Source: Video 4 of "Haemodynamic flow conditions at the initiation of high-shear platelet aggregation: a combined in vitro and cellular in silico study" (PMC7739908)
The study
The authors perfuse porcine whole blood or platelet-rich plasma through collagen-coated microfluidic channels with a narrowed (stenotic) section, and compare the experiments with blood flow simulations, to study the role of high shear in platelet aggregation.

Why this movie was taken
It is the example of heparinized whole blood in Casa's flow chamber (Q = 2.1 × 10⁻⁹ m³/s at the start condition, driven by a constant pressure head). Bright-field, 5× objective, seen from above; no fluorescent label. The channel is 480 µm wide; its height cannot be seen. Four vertical dashed lines mark the edges of the contraction (first to second) and expansion (third to fourth); the stenotic section lies between the second and third. Flow is left to right in the paper's plots, presumably here too. In whole blood, the authors read brighter areas as richer in platelets. Images were taken twice a second; playback is 5× real speed. No clock or scale bar.

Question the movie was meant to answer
Do platelet aggregates appear in whole blood in this channel, and if so, where and how do they change over time?

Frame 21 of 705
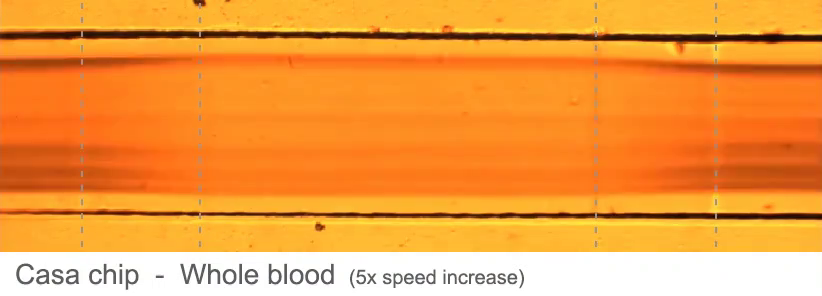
The system is heparinized porcine whole blood perfused over collagen, to test whether high shear makes platelets aggregate and where. Red cells absorb the light and supply the contrast; single platelets are not resolved here. In flowing blood generally, red cells crowd toward the core and push platelets toward the walls. There, von Willebrand factor (VWF) captured by collagen can stretch under high shear and expose sites for platelet GPIb. Slowed platelets can then activate through collagen receptors and link through integrin αIIbβ3. Heparin restrains thrombin, so fibrin should contribute little.

The first red cells are only now arriving: the channel starts full of clear fluid, and dilute lanes of blood have appeared in it over the last two seconds. Their smooth, lengthwise edges fit laminar flow. The side walls stay parallel while the blood is paler between the second and third lines, because this chamber narrows in its unseen height (PMC7596481), leaving fewer red cells in the light path. That paleness therefore need not mean platelets. Clear margins roughly 55 µm wide along both walls are probably priming fluid that the stream has not yet displaced. The isolated specks, including one on a side wall in the expansion, were there before any blood, so they are marks on the chip and not platelets. No aggregate is visible.

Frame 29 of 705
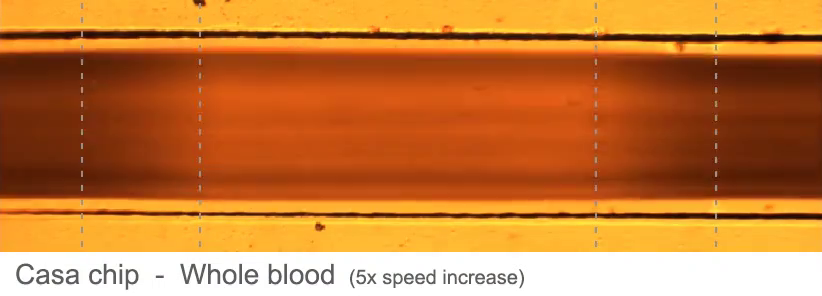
The channel is still filling: blood rich in red cells is replacing a diluted mixture. Absorption rises along lengthwise lanes, first near one side wall and along the opposite edge of the stream. A paler lane between them then fills, with a steep rise late in the interval. Lanes of different red-cell content running side by side fit laminar flow with little sideways mixing. The inlet and outlet darken almost together, so transit is probably fast compared with the change in supply.

The stenosis darkens less than the sections on either side, as expected from its reduced height. The stream widens and the cell-poor margins shrink to about half, so much of their width was priming fluid; a shallower edge or a cell-depleted layer could explain the rest.

No bright, growing patch appears at the walls or in the stenosis, so there is no sign of platelet aggregation yet.

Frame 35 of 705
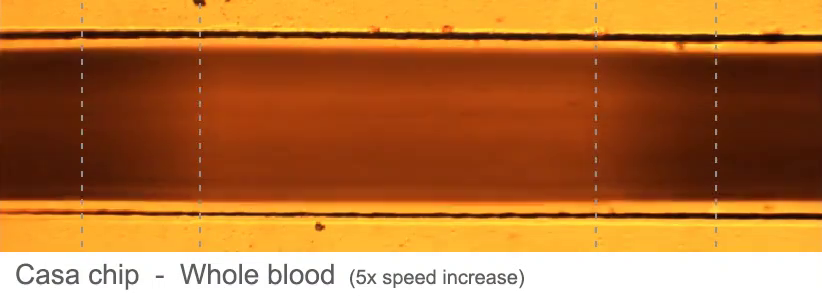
Red cells are still replacing the diluted mixture, and the supply is evening out across the channel. Absorption rises steeply early in the interval and more gradually afterwards, without levelling off. The side-by-side lanes merge, leaving only a slightly paler one in the stenosis toward one side wall. The sections outside the stenosis become dark but still pass some light, while the shallower stenosis stays clearly paler. Shading grades across the contraction and expansion, as expected if the channel height slopes there.

The cell-poor margins narrow by only a few micrometres and keep straight edges as the core fills. A lingering layer of priming fluid or a shallower channel edge could explain them.

Fuller blood probably brings more platelets and VWF to the collagen, with enough red cells to push platelets outward. Yet no bright, growing patch appears. A faint dark speck near the stenosis exit was there before the blood arrived, so it is a mark on the chip and not a platelet aggregate.

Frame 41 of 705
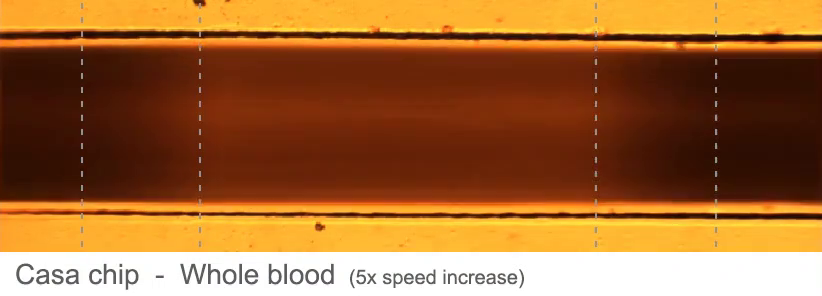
The channel is still loading with red cells. Absorption deepens by a similar amount in every successive image, while light outside the channel stays constant, so the blood itself is changing. This steady rise fits priming fluid being progressively diluted out of the supply, and gives no sign of separate parcels of blood.

The stenosis darkens strongly but stays paler than the sections on either side, as a shorter light path predicts. A slightly paler lane persists there, now roughly 40 µm nearer the midline. It is straight and shifts sideways rather than growing from one spot, so it probably carries fewer red cells and is not a platelet aggregate.

The margins shrink only slightly. The faint chip mark near the stenosis exit is no longer distinguishable, masked by denser blood. Any platelets adhering to collagen are likewise hidden, or still too few to displace red cells visibly.

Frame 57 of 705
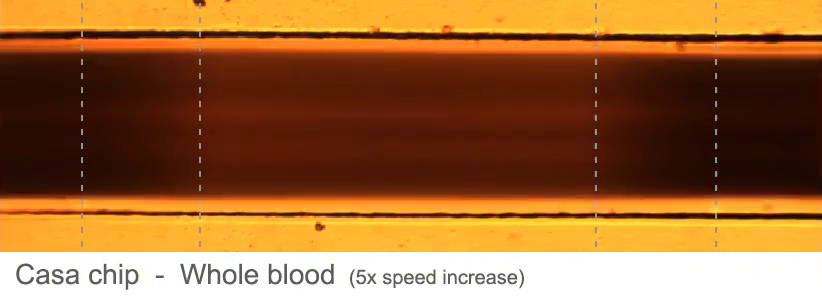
Cell-poor fluid is reaching both side walls late in this interval, after red cells had been filling the channel steadily. Through most of the interval absorption deepens and the paler lane in the stenosis fades into several faint, straight streaks. At the end, the core narrows abruptly, its edges moving inward by roughly 15 µm on each side along the whole visible length, from inlet to outlet.

The core becomes slightly paler in the same step. Red cells drifting inward or packing into the core should have darkened it, so a more dilute parcel of blood, carrying less red-cell-rich fluid at its edges, is likelier. A change in flow could contribute. The walls have not moved, so channel shape alone cannot explain the margins. The margin along one wall is tinted and streaked, suggesting that it still carries some red cells.

The widening is sudden, straight-edged and not confined to the stenosis, which argues against platelet aggregates growing from collagen. Platelets may be enriched in these margins, but brightness alone cannot show it. No discrete aggregate is visible.

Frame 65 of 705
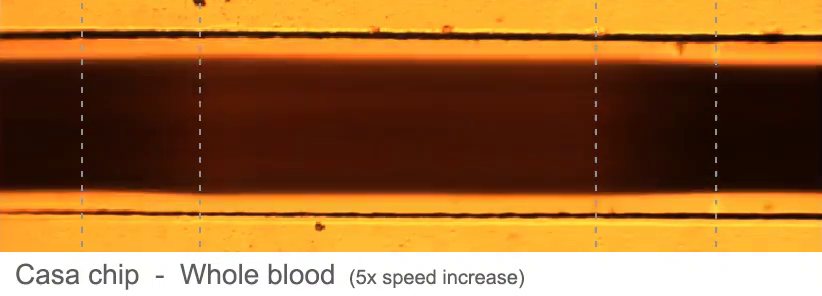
The stream of red cells narrows again, reopening wide cell-poor margins that are probably mostly plasma or residual priming fluid. First the core darkens strongly and its streaks fade, while its edges move a little inward and partly back. The edges then shift inward together in a single step, by roughly 15–20 µm on each side. The margin that was tinted also clears, so most of the red cells it carried have left.

As the margins open, the core turns slightly paler along its whole length. That repeats the earlier widening and favours another dilute parcel of blood over red cells packing inward or clumping in the core; a flow change could contribute. Both margins open along the entire visible length, too quickly and evenly for platelets accumulating on collagen. They are slightly narrower in the stenosis than beyond it, as slow fluid beside a wall should be where the channel is shallower.

The chip mark on the wall in the expansion stands out more because the margin around it has cleared; it predates the blood and is not an aggregate.

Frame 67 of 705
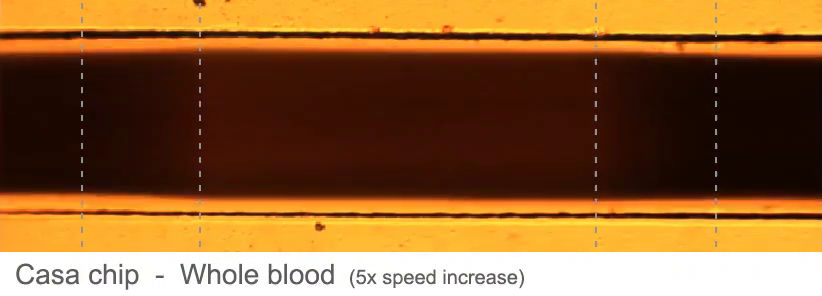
Red cells have swept back toward both side walls, reversing the withdrawal described in the last two notes. Within two frames the core's edges move outward along the whole visible length, by roughly 20 µm on one side and somewhat less on the other, and the remaining margins become slightly tinted as some red cells re-enter them.

The stenosis darkens at the same time. Cells merely spreading out from the core should have made it paler, so more red cells now lie in the light path. A denser parcel of blood, perhaps with a change in flow, is the likeliest cause. The quick reversal weakens steady inward drift or progressive red-cell clumping as explanations, and confirms that the margins were not attached platelet deposits.

The speck on the wall in the expansion now looks fainter and shorter without moving, so its earlier prominence was probably unmasking rather than growth. No platelet aggregate is visible.

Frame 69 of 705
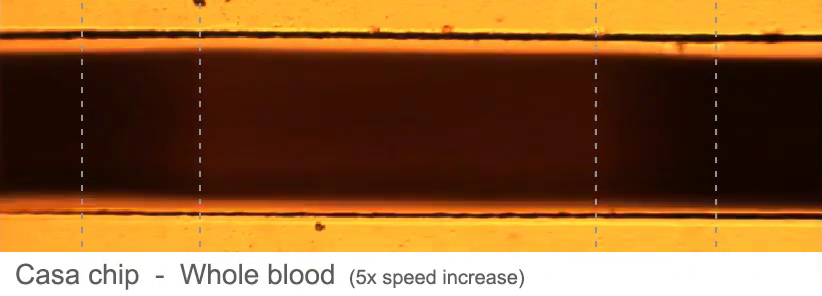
Red cells now spread further into one margin only, the one along the wall opposite the expansion speck. Beyond the expansion this happens within a single frame: the clear strip falls to less than half its former width, and the core's sharp edge becomes a graded tint. By the end, the tint runs along that wall through the visible length, while the core's other edge hardly moves and the stenosis keeps about the same absorption.

The last note described both sides refilling together; this further step is one-sided. A change in flow, or red cells drifting inward or outward, should affect both sides more evenly. Unevenly mixed blood arriving along one wall, partly replacing plasma or residual priming fluid, is therefore likelier. The soft edge suggests that red cells there are fewer, or occupy only part of the height.

The speck in the expansion stays put without clear growth. No platelet aggregate is visible, and the brighter margins remain too changeable to be attached platelets.

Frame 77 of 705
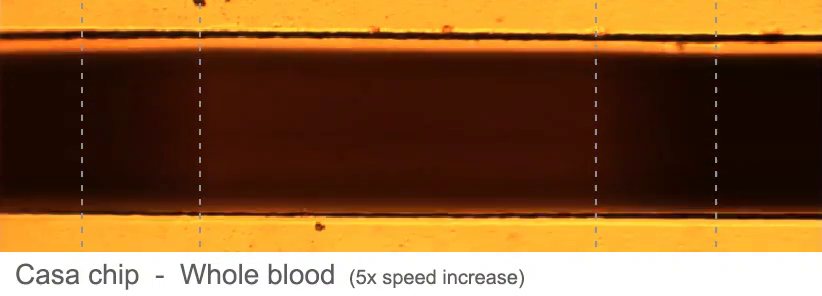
Red cells have now filled nearly all of the margin along the wall opposite the expansion speck, completing the one-sided advance of the last note. The strip first takes on a more even tint while still clearly paler than the core. Red cells then fill it to near-opacity outside the stenosis, while inside a faint pale fringe remains against the wall, perhaps because the light path is shorter there.

Since red cells can reach this wall, channel shape cannot account for its former 40 µm margin; replaceable cell-poor fluid, probably residual priming fluid or plasma, fits better. An ordinary cell-depleted layer, typically only a few micrometres wide, could remain unseen.

The opposite margin narrows slightly beyond the expansion but stays clear elsewhere, so cell-poor fluid probably still runs there. That wall may therefore receive fewer red cells to push platelets outward, though platelet supply cannot be seen. The speck does not grow, and no bright, wall-attached platelet aggregate is visible.

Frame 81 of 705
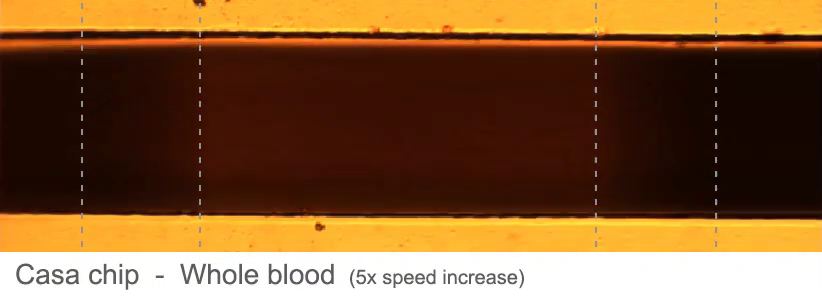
Red cells are now displacing cell-poor fluid along the second wall, the one carrying the expansion speck, while finishing their takeover of the opposite one. The margin first becomes tinted beyond the expansion and near the inlet while staying clear in the stenosis. Within a single frame the core's edge then moves outward along the whole visible length, leaving a strip roughly half as wide and duller. The pale fringe on the opposite wall of the stenosis also almost disappears.

Tint before near-opacity repeats the sequence at the first wall, so late, unevenly mixed blood probably flushes out residual priming fluid or plasma here too. The stenosis core absorbs about as before, so cells thinning out from it is less likely, though a flow change cannot be excluded.

The difference in red-cell supply between the walls is therefore shrinking. The speck is being masked rather than growing, and no bright platelet aggregate is visible.

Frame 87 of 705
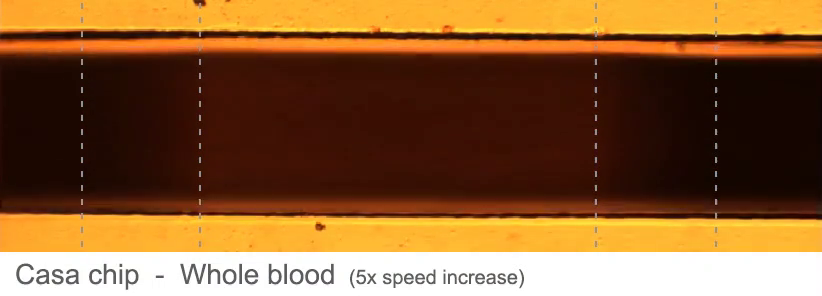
Red cells have withdrawn from both side walls again, reopening the cell-poor margins that had been closing. Along the wall with the expansion speck, the core barely moves at first, then its edge jumps inward within a single frame along the whole visible length, about 20 µm by the end. The opposite wall follows slightly later: a strip roughly 35 µm wide returns, but it stays tinted, so some red cells remain there.

This reversal corrects my reading of a nearly finished, one-way washout of priming fluid. Cell-poor fluid must be reaching the walls again, or red cells must be moving inward repeatedly. Pulses of unevenly mixed supply remain likely, since the walls respond at different times; flow changes or red-cell clumping could contribute. The stenosis core absorbs about as before, giving no sign of strong inward packing.

The expansion speck reappears in place without clear growth. Margins that open this abruptly and evenly are not attached platelet aggregates.

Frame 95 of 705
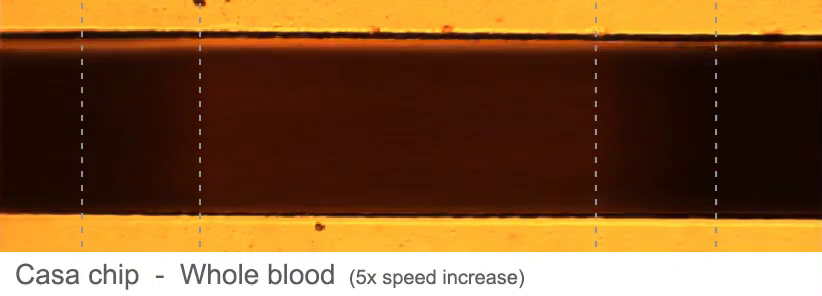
Red cells are refilling both margins, so the opening in the last note was temporary. Along the wall opposite the expansion speck, the tinted strip darkens from the first image and is almost gone by mid-interval, lingering longest in the stenosis. Along the speck wall, red cells also begin to enter early, first beyond the expansion and then near the inlet, while the stretch beside the stenosis stays clear until late. Only then does the core's edge move outward there, leaving a duller margin that is roughly a third narrower in the stenosis and thinner still beyond the expansion.

The two sides fill at overlapping times but different speeds, so unevenly mixed pulses of cell-rich and cell-poor fluid still fit, though fully separate pulses for each wall are less certain. The stenosis core does not become paler as the margins fill, so the added red cells probably arrive with new blood; a flow fluctuation could contribute. Such repeated reversal also weakens progressive red-cell clumping as an explanation.

The expansion speck is masked again. No persistent, bright wall-attached growth is visible, so there is still no sign of platelet aggregation.

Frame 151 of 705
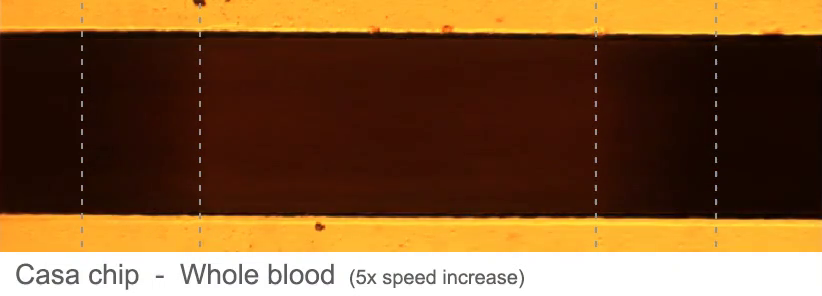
Red cells now reach both side walls along the visible length, so the channel is carrying whole blood across its full width. The last cell-poor margin, along the expansion-speck wall, closes in fading pulses: it narrows, reopens wider but tinted, fills almost completely, returns as a fainter strip, then disappears. The opposite wall stays filled throughout.

Each reopening carries more red cells, as expected if a limited store of priming fluid or plasma is running out, although a settling flow could look similar. Washout with reversals therefore fits better than a lasting supply of cell-poor fluid. The stenosis core absorbs about as before, with only faint lengthwise streaks, so the red cells filling the margin probably came with fresh blood.

Both walls should now receive platelets and VWF under more comparable conditions. No bright, wall-attached platelet aggregate is visible, but small deposits beneath this dense blood could be missed. This is a better baseline than the early frames.

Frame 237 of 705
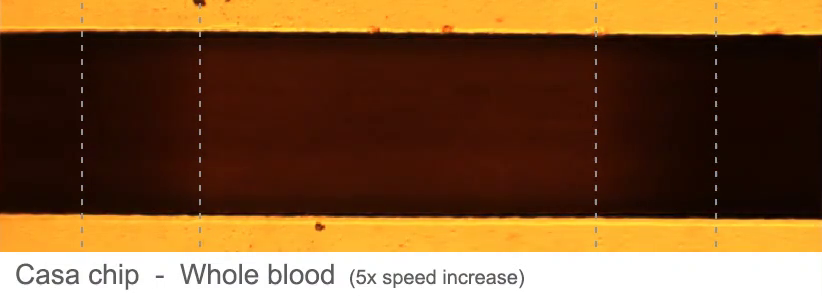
Whole blood now perfuses the collagen steadily, and the margin reversals have stopped. Early in the interval, the last faintly paler fringes beside the stenosis walls give way to bands darker than the core, which then persist. The previous note therefore called full-width filling slightly early. Red cells now fill the light path beside both walls, which further argues against shallower channel edges. The darker bands could reflect more red cells there, a deeper edge or shadowing by the wall; they do not look like platelet-rich layers, which should be brighter.

The stenosis core becomes very slightly paler, most noticeably toward the expansion-speck wall at the end. This is diffuse, streaked along the flow and close to ordinary fluctuation. A slightly lower red-cell content is enough to explain it; early platelet deposition displacing red cells is possible but unproven. Platelets may already be binding VWF on collagen, but no discrete, growing aggregate is visible.

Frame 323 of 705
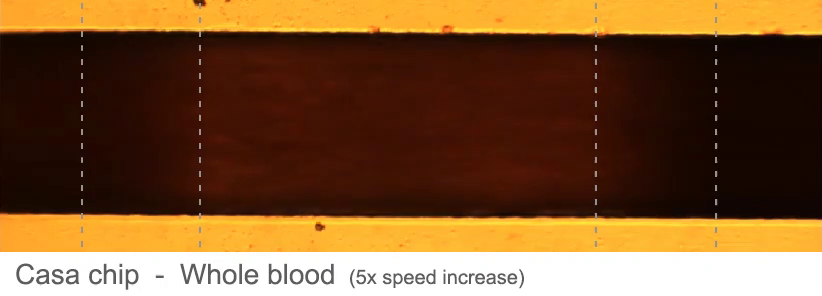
Platelets are probably starting to deposit inside the stenosis, because the blood there is losing its even, streaked appearance. Small, irregular paler patches appear among darker ones. They are hard to separate from flicker at first, but in the last third of the interval the same pattern recurs in the same places while blood passes through, unlike the earlier long lanes, which shifted sideways. Discrete patches show best in the entrance half. In the exit half the pale features are drawn out along the flow, but they hold their places too, so deposition may be starting along much of the stenosis. The stenosis as a whole does not become clearly paler, so a general fall in red-cell content would not explain this.

One explanation is small platelet aggregates on the collagen-coated roof or floor, displacing red cells from the light path. VWF–GPIb capture under high shear would favour this, but neither molecule is visible. Red-cell clumps are an alternative, although high shear usually disperses them. The contrast is still weak. The side walls show no growth, and the nearly opaque sections outside the stenosis could hide similar deposits.

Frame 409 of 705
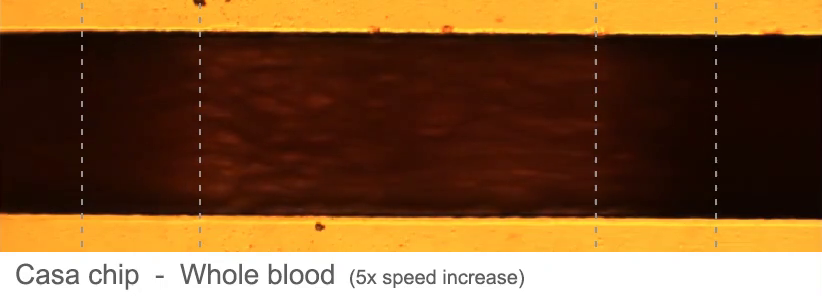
Platelet aggregates are now probably growing on the collagen-coated roof or floor of the stenosis. The faint patches of the last note become steadily more distinct, and several hold their position through most of the interval while blood streams past. That persistence favours attached deposits over drifting red-cell clumps. They are densest just inside the entrance and in the first third of the stenosis, with fewer, fainter ones towards the exit. By the end many are elongated along the flow, roughly 50 µm long and 20 µm wide.

As each deposit thickens, it should displace red cells from the light path and transmit more light. Dark, slightly oblique gaps sharpen between the patches near the entrance, so red cells are probably being steered around them. Entrance preference fits VWF–GPIb capture where shear rises, with upstream deposits perhaps depleting platelets further along, but neither is shown. The side walls show no growth, and the near-opaque sections outside could hide deposits.

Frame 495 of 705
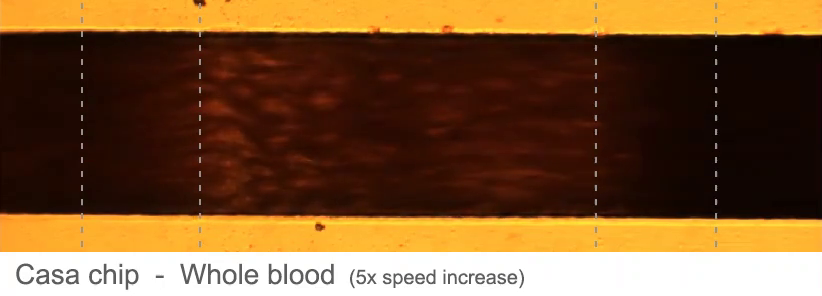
Platelet aggregates are now consolidating just inside the stenosis entrance, and growth there outpaces the rest of the channel. The same deposits brighten gradually through the interval without moving downstream, which makes drifting red-cell clumps still less likely. From mid-interval, neighbouring deposits nearest the entrance thicken and partly join, most clearly toward one side wall, where a broad, grainy mass over 100 µm across forms. Further in, they stay separate, broadening into tapered islands.

Platelets captured from passing blood probably bind those already attached, through VWF–GPIb and then αIIbβ3, so each deposit becomes a site for more capture. The dark gaps between deposits sharpen into a branching, oblique network, as expected if red cells are funnelled through the remaining passages. The exit half keeps longer, fainter streaks, about 100 µm along the flow. They hold their positions as firmly as the entrance deposits, so they are probably thinner attached deposits, or red-cell-poor wakes trailing from them.

Blood between deposits and in the expansion darkens slightly late on. Under a constant pressure head, growing deposits should lower flow, but neither flow nor occlusion is measurable here.

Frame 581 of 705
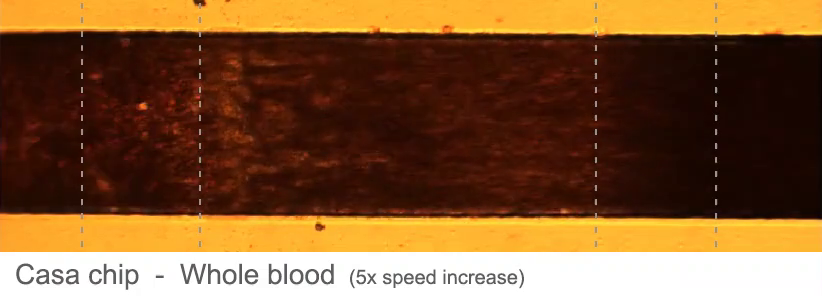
Platelet aggregates have merged into a nearly continuous barrier just inside the stenosis entrance, and blood flow has slowed sharply as a result. Early in the interval, the entrance deposits brighten and join sideways until a grainy band about 100 µm long spans most of the channel width. The islands behind it keep their places, then lose contrast late on.

From mid-interval, blood in the contraction loses its smooth streaks. It becomes coarsely speckled, with pale spots up to about 20 µm, and the speckling reaches upstream of the first line by the end. The spots move too fast to follow at first; by the end they can be followed from image to image, travelling downstream at roughly 75 µm/s. They are therefore not attached. Whole blood in the study's other chamber becomes speckled in the same way as its stenosis closes, so plasma gaps between red cells clumping in slow flow are likelier than drifting platelet clumps. Finer graining in the exit half also fits slowing.

Under a constant pressure head, added resistance lowers flow, so near-occlusion is likely, but blood is still moving through remaining passages.

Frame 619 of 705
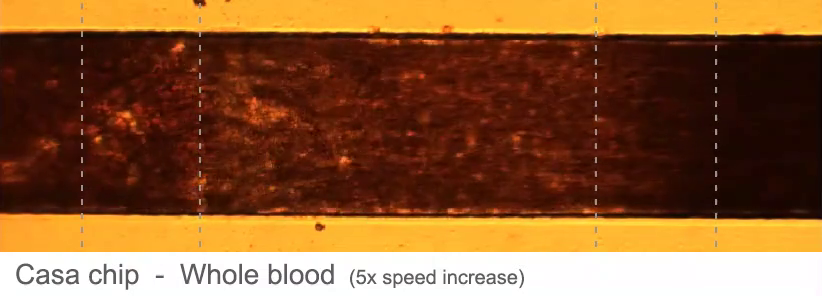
Flow past the entrance barrier is now a slowing creep rather than a full stop. Blood in the contraction moves downstream at roughly 40 µm/s early in the interval and about 16 µm/s by the end, and blood beyond the barrier at about 35 µm/s. The deposits in the first 100 µm of the stenosis stay in place under this moving blood, so the barrier is holding while some blood leaks past.

Pale clumps in the contraction travel with the blood and enlarge, the biggest to over 50 µm across. Whole blood in the study's other chamber forms similar pale pockets on both sides of its stenosis once flow stalls, so plasma gaps among clumping red cells explain them more simply than platelet aggregates; drifting platelet clumps remain possible without a label.

A bright, grainy tongue near the midline extends roughly 100 µm further into the stenosis. It could be platelets newly captured behind the band, or plasma-rich blood leaking through. Beyond it, the islands fade under spotted blood that reaches into the expansion, but their pattern can still be made out, so they are probably masked more than lost. Thin pale fringes appear along both stenosis walls, probably plasma left by clumping red cells.

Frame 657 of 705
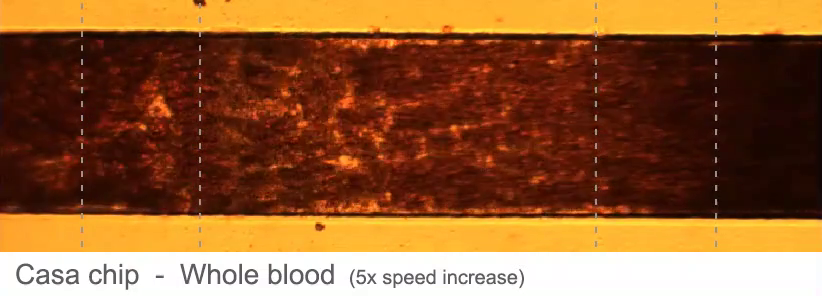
Blood beyond the entrance barrier is probably separating into red-cell clumps and plasma pockets as it creeps along. Small pale pockets gather about a third of the way along the stenosis early, then join from mid-interval into a branching web across much of the channel, reaching bright patches at both side walls. The web travels: its brightest clump moves nearly 40 µm in the last third, about 16 µm/s, the same pace as the blood nearer the exit. It is therefore carried by the flow and is not a second, anchored barrier. Its brightest parts transmit far more light than the attached entrance deposits, which suits plasma better than packed platelets, though loose platelet fragments cannot be excluded.

The deposits just inside the entrance do not move, so the barrier is not yielding. In the contraction, the large clump advances by about 90 µm as blood there slows from roughly 17 to 8 µm/s, so inflow is still falling.

The stenosis pales most beyond the barrier. Whole blood stagnating in this kind of chamber is known to transmit more light (PMC7596481), so paling here cannot be read as platelet gain; perhaps the barrier also passes plasma more easily than red cells. Blood still leaks through, so occlusion is not complete.

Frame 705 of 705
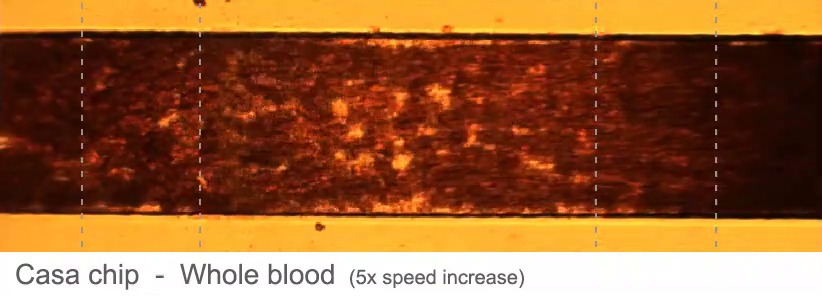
Pale pockets in the creeping blood are gathering into compact islands, while the attached deposits at the stenosis entrance stay in place. The branching web separates by mid-interval into pockets roughly 40–60 µm across with dark, red-cell-rich gaps between them. In the second half several advance together by 50–60 µm while largely keeping their shapes, at about 11 µm/s. Blood nearer the exit moves at almost the same pace, so the islands are riding the flow, neither anchored to collagen nor sliding as a plug of their own. Plasma collecting between clumping red cells is the simplest explanation; loose platelet clumps held by αIIbβ3 remain possible.

In the contraction, pale material briefly lines up across the channel, then breaks up. One piece shifts about 75 µm in shortening steps and fades at the stenosis entrance, and blood there now moves at only 5–7 µm/s. Inflow is still falling but has not stopped, so the channel ends nearly, not completely, occluded. Overall, attached deposits probably began along much of the stenosis, grew fastest and joined just inside its entrance, and held there while the leak past them fell to a creep.

